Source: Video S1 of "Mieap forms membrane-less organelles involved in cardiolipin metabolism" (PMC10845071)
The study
Mieap (also called SPATA18) is a p53-inducible protein linked to mitochondrial quality control and tumour suppression. Cultured human cells made to express Mieap contain Mieap structures that were earlier described as vacuole-like. The authors use fluorescent tags, live imaging, electron microscopy and lipid analysis to ask what these structures are and what they do.

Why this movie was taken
It is part of the first, basic description of the structures in living cells. Mieap is tagged with EGFP, so fluorescence reports where the tagged protein is. The tagged protein is introduced by the authors; it is not the cell's own Mieap. Left panel: differential interference contrast (DIC) view of part of a cell. Right panel: EGFP-Mieap fluorescence of the same field, shown in grey. Confocal microscope. The printed clock runs from 0 s to 1 h 13 min 30 s over 45 frames. Scale bar 10 µm. The cell line is not stated for this movie; it is probably A549 (human lung cancer).

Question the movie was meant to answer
What do the EGFP-Mieap structures look like, and how do they behave over time in a living cell?

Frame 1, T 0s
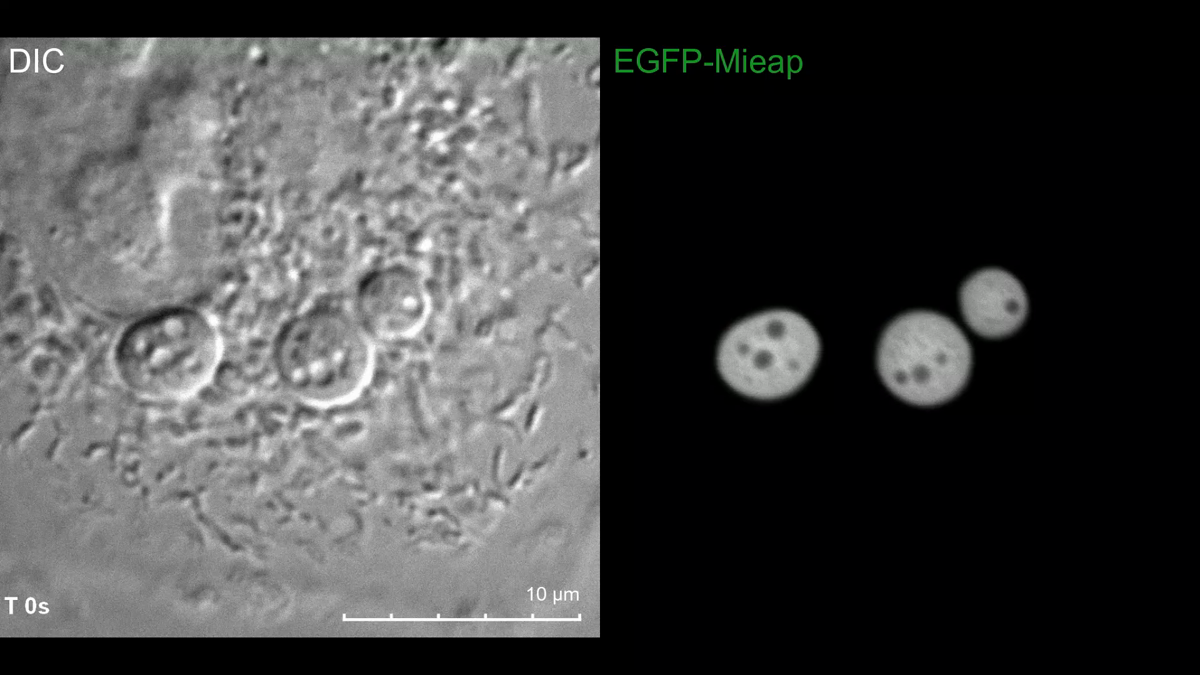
The cell has gathered its EGFP-Mieap into three compact bodies beside the nucleus, which is probably the large smooth region that the first body abuts. Around them lies the working cytoplasm, with crowded granules near the nucleus and short rods and threads toward the cell edge that are probably mitochondria, the organelles Mieap is thought to help maintain.

Tagged Mieap fills each body throughout, rather than outlining it as a membrane protein would outline a vacuole, and the surrounding cytoplasm is almost dark, so the protein is strongly concentrated inside. The bodies measure roughly 3 to 4.5 µm and two are nearly circular. Rounding suggests a liquid-like material under surface tension, as in known protein condensates, but a membrane-bound sac packed with Mieap could look similar. The body by the nucleus is slightly oval, perhaps from pressure by its neighbours.

Each body also holds one or more round, Mieap-poor pockets that match distinct spots in DIC, so they are real inclusions of a different material or phase; their content is unknown here. The two bodies farther from the nucleus lie almost in contact. Time will test whether bodies fuse, whether pockets move or merge, and whether the structures persist; one frame cannot show fluidity.

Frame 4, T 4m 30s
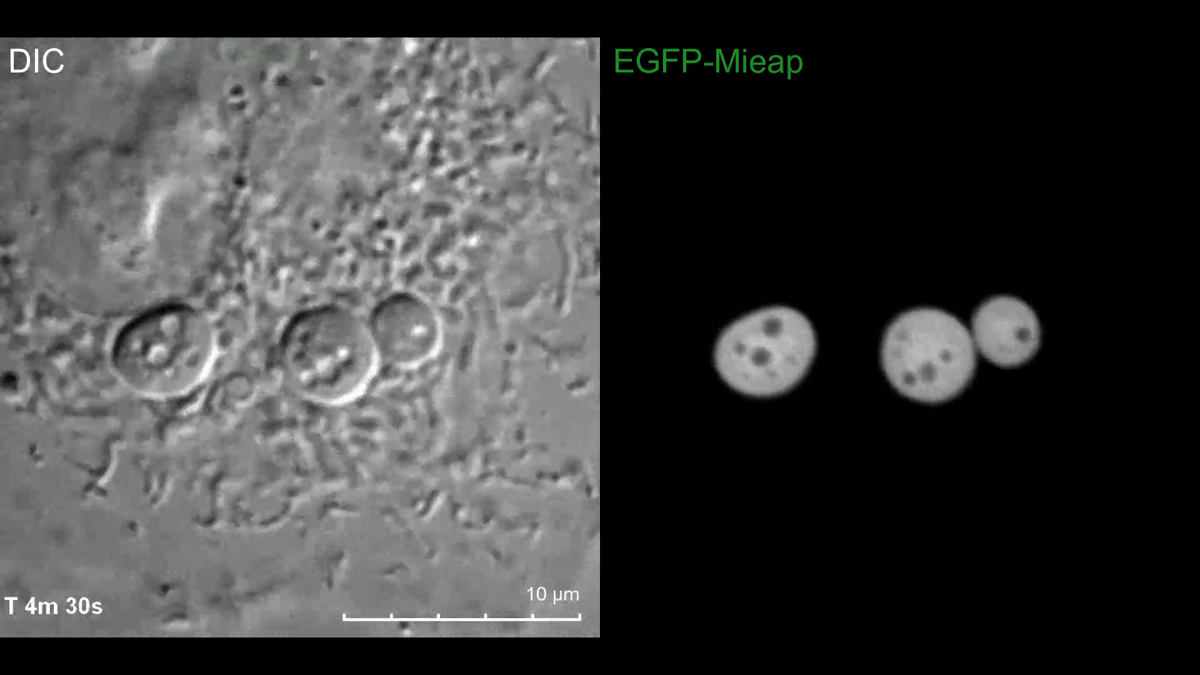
The smallest Mieap body slides partway around its larger neighbour and comes to press against it, yet the two stay separate. It swings by roughly 20° and shifts about 1.3 µm, while the larger body barely moves. The smaller body's pocket keeps facing the same way, so there is little sign of rolling. Crowded organelles or cytoskeletal forces probably push it; the mitochondria-like threads nearby rearrange completely in the same minutes.

The bodies hold their size, outline and Mieap signal, so they are stable compartments on this timescale. The pockets also nearly keep their spacing, which suggests a viscous interior or held pockets rather than a freely flowing one. Faint extra Mieap-poor patches appear in the larger body, but these may be pockets drifting into the focal plane.

Touching without merging does not rule out a liquid: contact is recent, and a surface layer, a membrane or high viscosity could each delay fusion. The oval body stays oval, so it is not simply relaxing to a sphere.

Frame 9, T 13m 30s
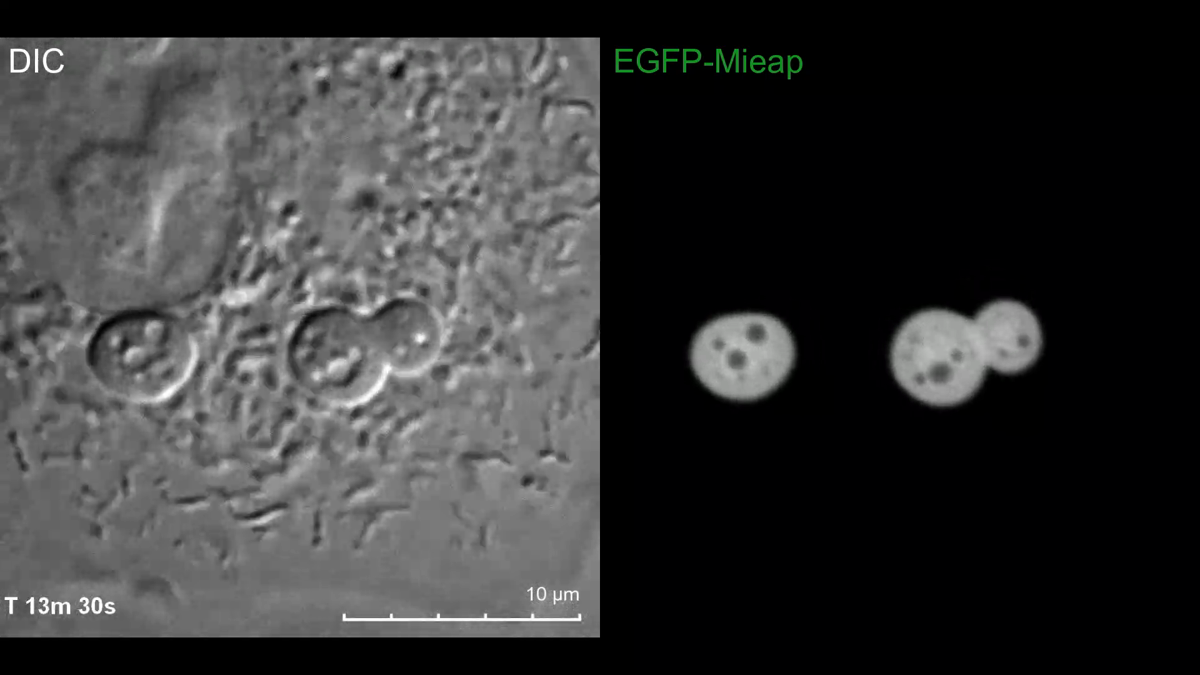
The two touching Mieap bodies are now coalescing. Between about 6 and 9 min their contact broadens into a neck, which reaches roughly 2.2 µm, and the DIC boundary between them fades until one outline runs around both. The join is not featureless: by the end EGFP-Mieap forms a narrow seam across the neck, nearly 10% brighter than the material on either side. The bodies therefore share an outline while something still marks where their surfaces met, perhaps a trapped surface layer or a Mieap-binding membrane. The delay after contact probably reflects a barrier that had to drain or break; surface tension would then pull the bodies together.

Progress over minutes, with both lobes still distinct, points to a very viscous liquid-like material. Fusing membrane-bound sacs with thick contents could look similar. The pockets keep their places within each lobe, so there is no sign of large-scale mixing.

The oval body drifts about 1 µm and turns by some 10 to 20°. Its pockets turn with its long axis, so it moves largely as a unit, probably pushed by the surrounding cytoplasm. The side facing the nucleus looks flatter, perhaps from pressure there.

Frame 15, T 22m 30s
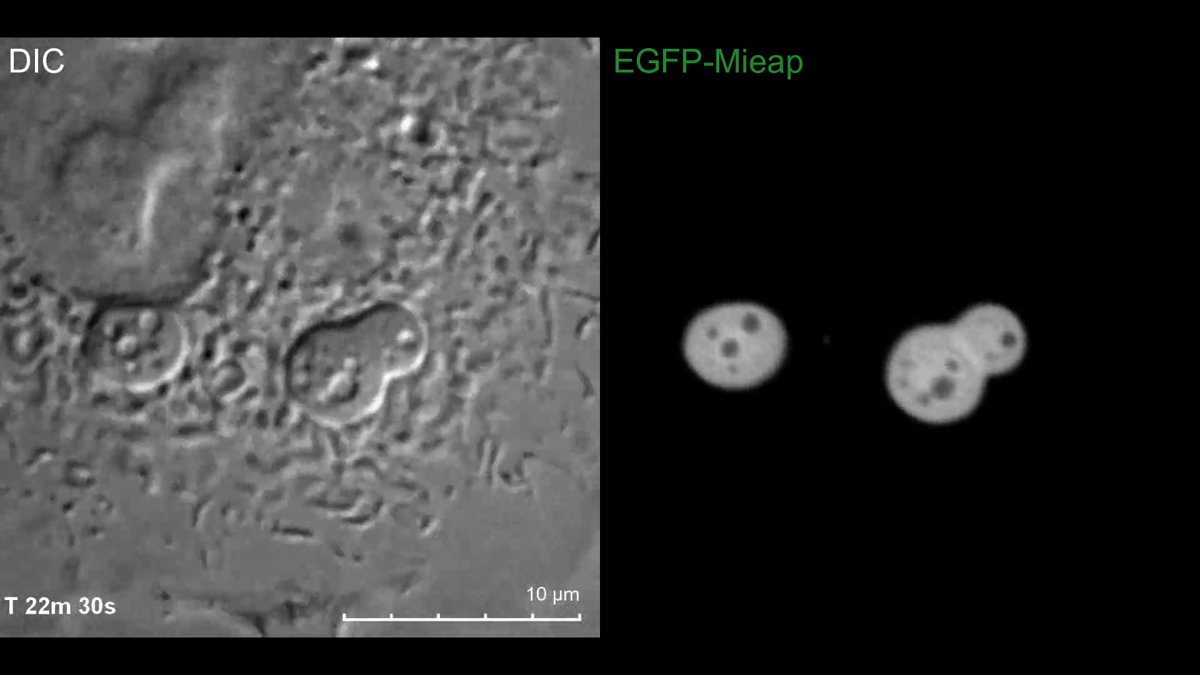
The two joined Mieap bodies keep coalescing, but very slowly. Their neck widens from about 2.2 to 2.7 µm, the notches become shallower, and the nearest large pockets on either side of the join draw together from about 2.9 to 2.6 µm, so the lobes really move into each other. Surface tension is probably filling in this sharply curved waist while a viscous interior resists it. The EGFP-Mieap-rich seam stays at the junction with steady contrast and lengthens as the neck widens. Its narrowness and constancy favour an interface over simple overlap in depth, although DIC shows one continuous outline.

The pair also swings by roughly 15°, and the pockets in both lobes turn in nearly the same sense and amount. The join therefore transmits force, and the contents turn together rather than swirling; cytoplasmic movement probably drives the swing. The pockets neither merge nor cross the neck.

The unfused body keeps its pocket pattern and drifts about 0.6 µm toward the nucleus. A tiny, faint Mieap spot appears between the bodies late on; it may be newly formed or have drifted into focus.

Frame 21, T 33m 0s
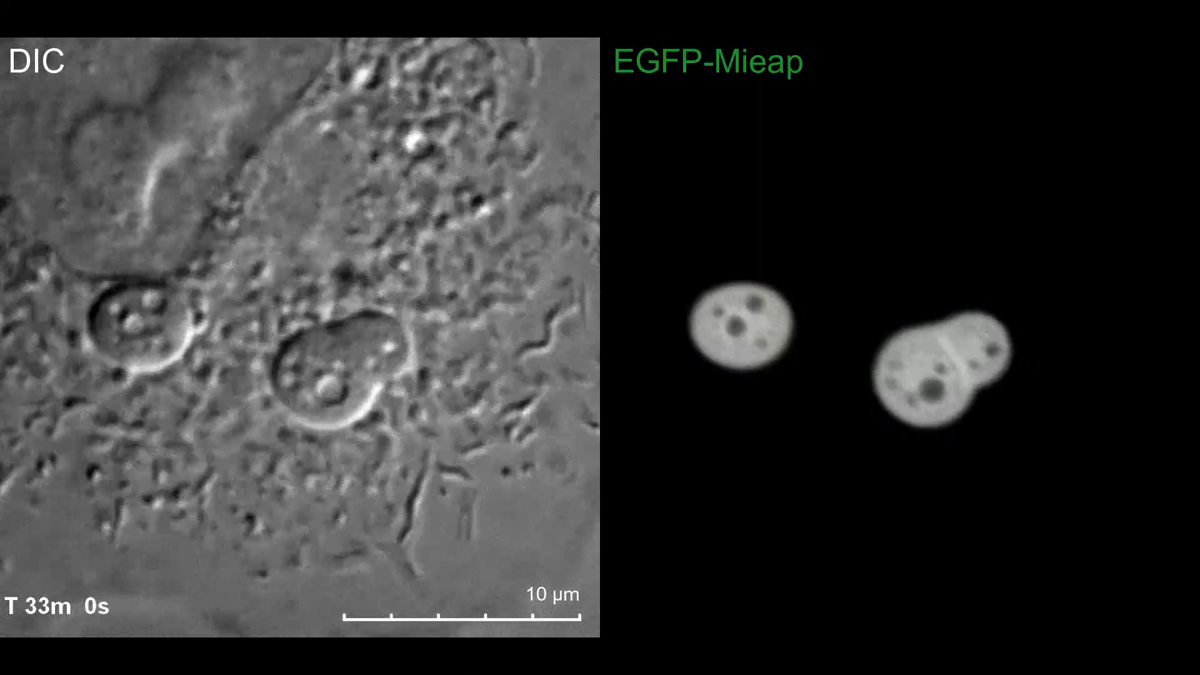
The joined Mieap bodies keep drawing together, while the internal boundary between them persists and grows longer. The waist widens from roughly 2.7 to 3.3 µm and the lobes become more compact, consistent with surface tension slowly pulling in a viscous material. The seam lengthens with the waist and is now easy to see as a nearly straight line, but it stays about as narrow and only about 10% brighter in EGFP-Mieap than the lobes. An interface that neither dissolves nor broadens while the outline relaxes fits a persistent Mieap-rich layer, perhaps trapped surface material, better than broad overlap in depth. The interiors may therefore not be fully connected. A boundary membrane that binds Mieap remains possible.

The pockets stay on their own sides of the seam, yet the nearest large ones across it close from about 2.6 to 2.3 µm, so the material between them is being displaced. The largest pocket looks rounder in DIC, without a clear merger. The unfused body moves about 0.9 µm with its nearby nuclear edge; its main pockets keep their arrangement, while small ones change, probably through a focus shift or tilt. The tiny Mieap spot does not persist.

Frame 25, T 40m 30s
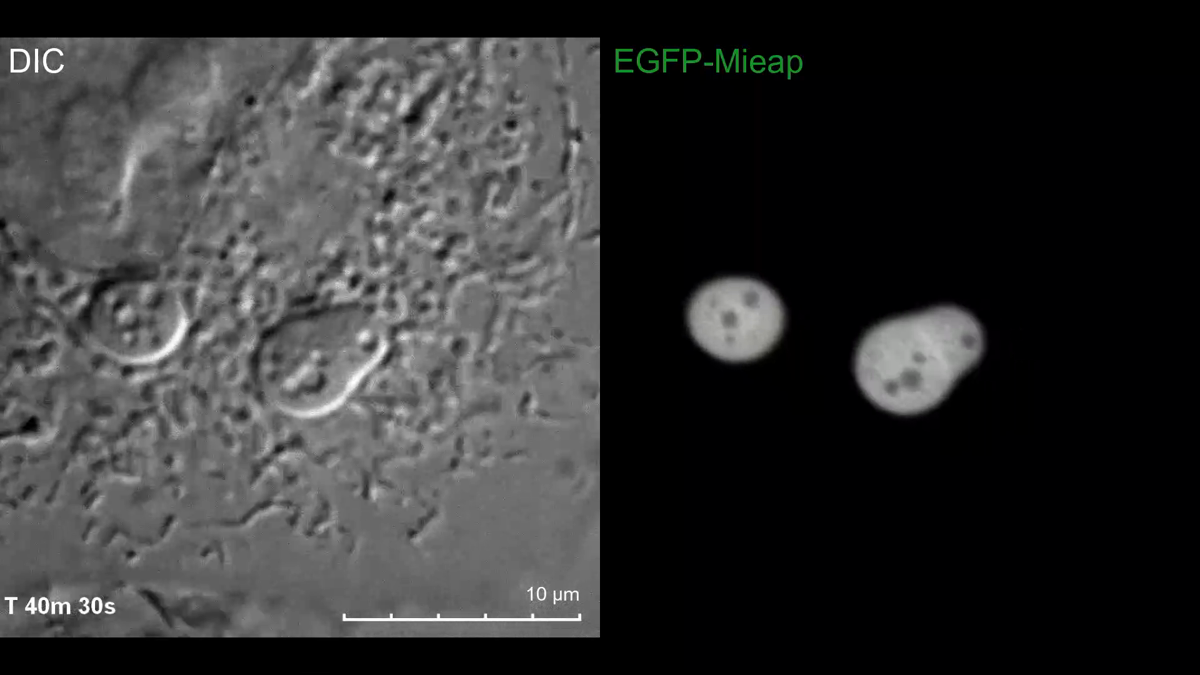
The joined Mieap bodies continue to round up into one pear-shaped body, mainly by filling in the waist. The notches become shallow, each losing a third or more of its depth, the neck changes only slightly at about 3.3 to 3.4 µm, and DIC shows a smoother common edge. This fits surface tension acting first where the outline curves most sharply, while a very viscous interior slows the rest.

The Mieap-rich seam pales at 39 min, but so do the whole section, the small lobe and several pockets, and seam and pockets are regaining contrast together by 40 min 30 s. Tilt or defocus therefore explains the dip better than dissolution of the interface. Full interior continuity is still unproven.

The main pockets of the large lobe nearly keep their spacing; two nearly touch without merging, and none crosses the seam. The outline therefore relaxes without visible mixing of the contents. The joined body moves about 1 µm toward the unfused one, which shifts only about 0.4 µm, so the cytoplasm probably pushes them separately; mitochondria-like threads rearrange much faster.

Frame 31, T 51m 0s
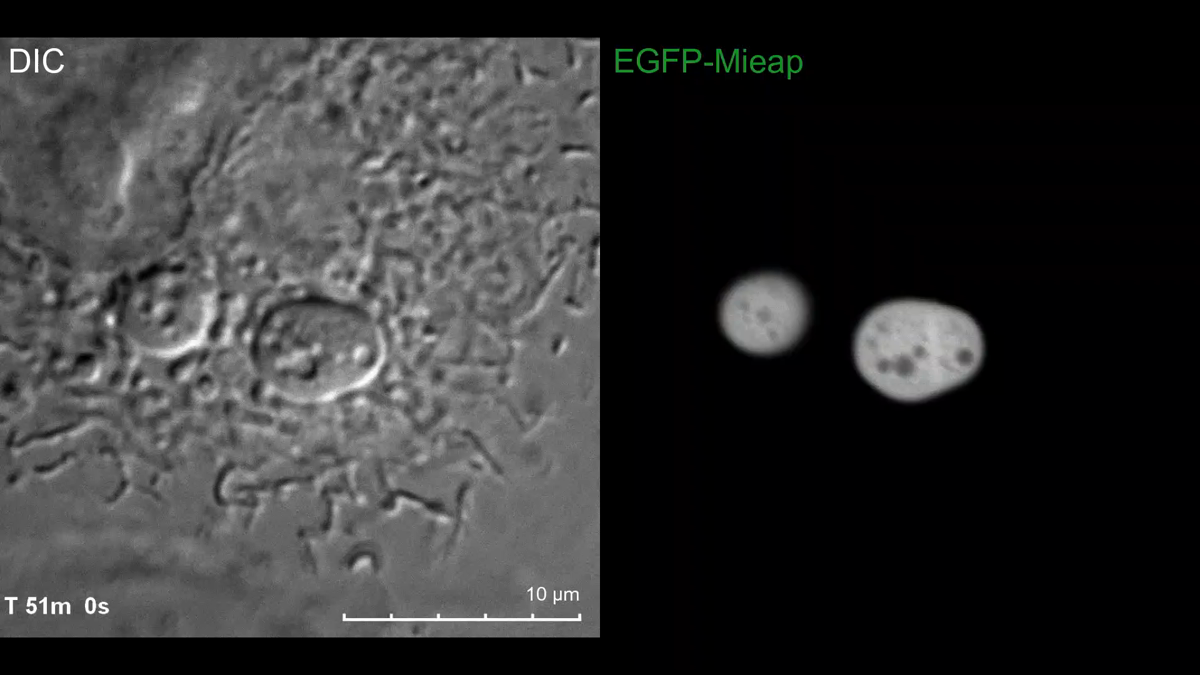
The joined Mieap bodies have nearly erased their waist and become one egg-shaped body, while their contents still do not visibly mix. The side notches almost disappear, the junction widens to about 3.9 µm, and the length falls from about 5.7 to 5.5 µm, as expected if surface tension drives slow flow in a very viscous material.

The Mieap-rich seam is back to nearly its full contrast by 42 min and stays visible in every following frame, still about 8% brighter than its surroundings. Its brief paling therefore came from tilt or defocus. An interface apparently outlasts the relaxation of the outer shape.

The body also turns by about 25°, mostly between 42 and 45 min. Pockets on both sides of the seam turn with it, so cytoplasmic forces probably swing it as a coherent unit. The nearest large pockets across the seam draw closer, to about 1.9 µm, yet none merges or crosses.

The unfused body moves about 1.2 µm toward the pair but does not touch it. Its dimming and pocket loss come with a blurring edge, suggesting it leaves the focal plane rather than losing Mieap.

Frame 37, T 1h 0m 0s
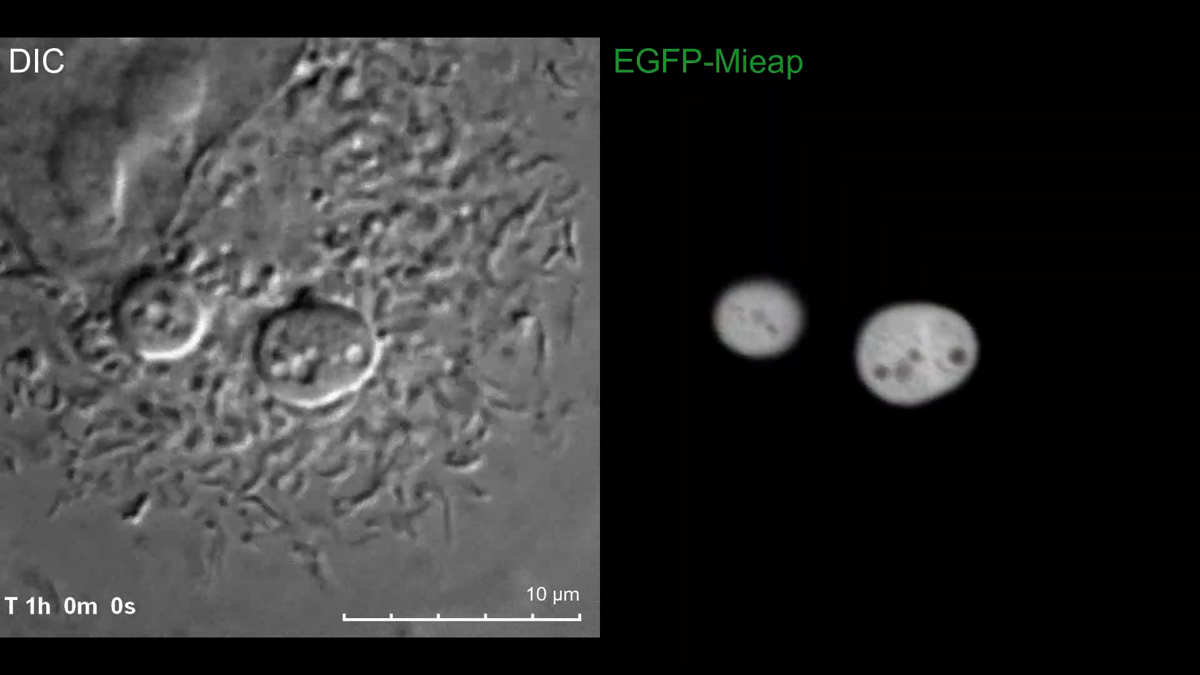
The joined Mieap body is still relaxing toward a rounder shape. Its length falls from about 5.5 to 5.2 µm while its width barely changes, and the former small lobe's end broadens, leaving a blunt oval. The ratio of length to width falls from about 1.3 to 1.2, continuing the smooth decay seen since the neck formed. With the sharply curved waist nearly gone, surface tension probably has less curvature to work against, so each further change should be smaller.

The largest pocket and the lone pocket across the old junction draw together from about 2.6 to 2.5 µm, while those within the large lobe largely keep their spacing. The halves are therefore settling together, not stirring. The largest pocket looks paler in EGFP-Mieap yet persists in DIC, so it is probably partly out of focus. The seam persists throughout as a line 7 to 8% brighter than its surroundings, so the interface is not visibly dissolving.

The unfused body stays over 2 µm away, so its earlier approach looks like cytoplasmic drift rather than attraction. Near the cell edge, long mitochondria-like threads give way to shorter, more crowded rods; fragmentation, movement or a focus shift could explain this.

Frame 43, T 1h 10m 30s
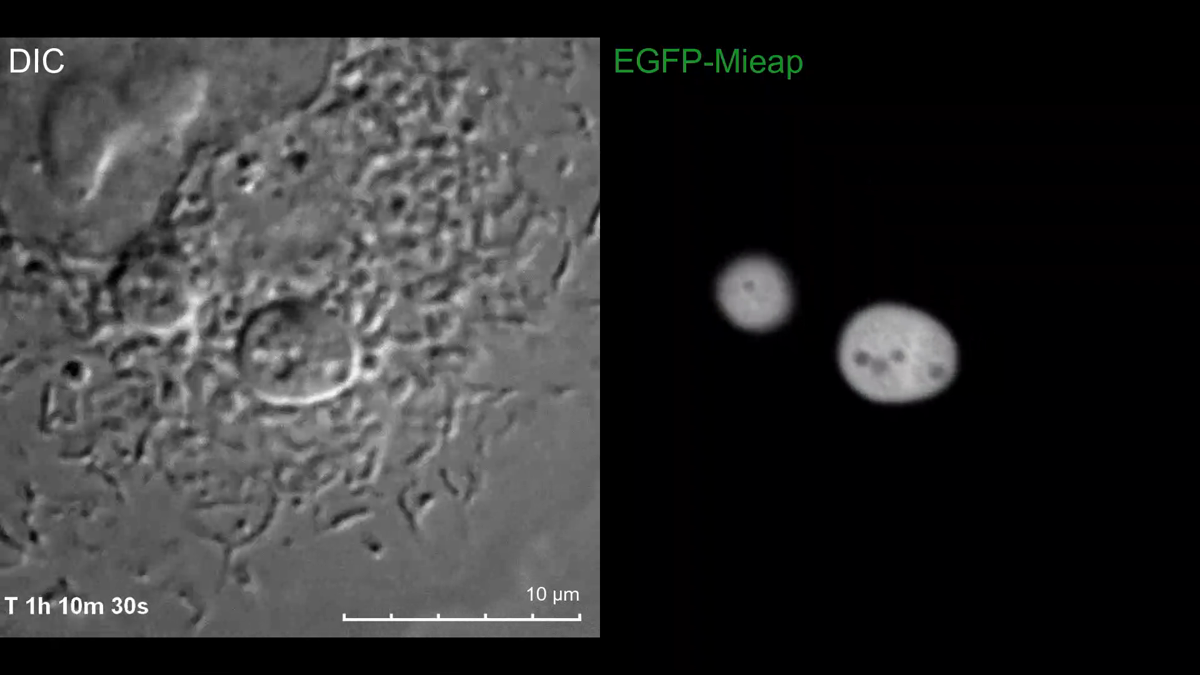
The joined Mieap body changes shape only slightly now, and it mostly turns in place. It remains a blunt oval of about 5.1 by 4.2 µm, with any shortening close to measurement error. The slow decay of its elongation up to 1 h predicts only a small further change here, so the oval may simply be a relaxation not yet finished. A stiff, gel-like interior or the internal boundary could also be holding it, but this interval is too short to show an arrest.

The body turns by some 20 to 25° in two steps, near 1 h 5 min and after 1 h 9 min. Pockets on both sides of the seam turn together and keep nearly the same spacing, so cytoplasmic forces probably swing it as one unit. The Mieap-rich seam turns with them and stays visible throughout at nearly constant contrast. No pocket visibly crosses it or merges.

The unfused body shifts about 1 µm but stays over 2 µm away. Its section looks rounder and its pockets come and go as its DIC edge blurs, so focus or tilt is likelier than relaxation. Longer mitochondria-like threads near the cell edge weaken the case for lasting fragmentation.

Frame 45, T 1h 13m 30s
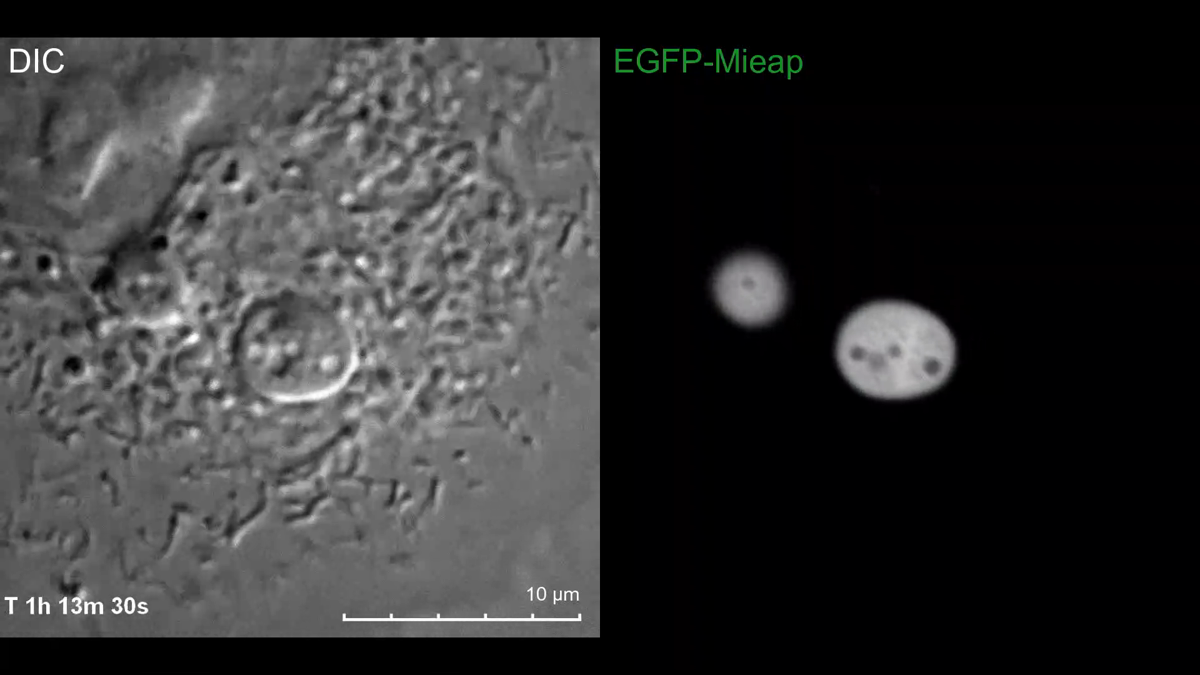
The joined Mieap body shows no measurable change of shape over these 3 min: it stays a blunt oval of about 5.1 by 4.2 µm, its turning pauses, and its pockets nearly keep their spacing. At its slow pace of relaxation little change would be expected, so this does not show that it has come to rest. The isolated pocket across from the cluster becomes sharper in both EGFP-Mieap and DIC while a clustered one pales, which fits a small tilt or focus shift better than exchange of contents. The Mieap-rich seam is still there, slightly weaker at about 6% above its surroundings, so the interface has lasted an hour.

Both bodies shift by a similar 0.2 to 0.3 µm, so this is probably shared drift, and the gap between them remains over 2 µm. Mitochondria-like threads keep rearranging around them within 90 s.

Over the whole movie, Mieap-filled bodies persisted, touched, coalesced and partly rounded within an hour. That supports a very viscous, condensate-like material with separate internal phases. The lack of visible mixing and the lasting seam leave a viscoelastic interior or a bounding membrane possible; photobleaching recovery and electron microscopy could help separate these.

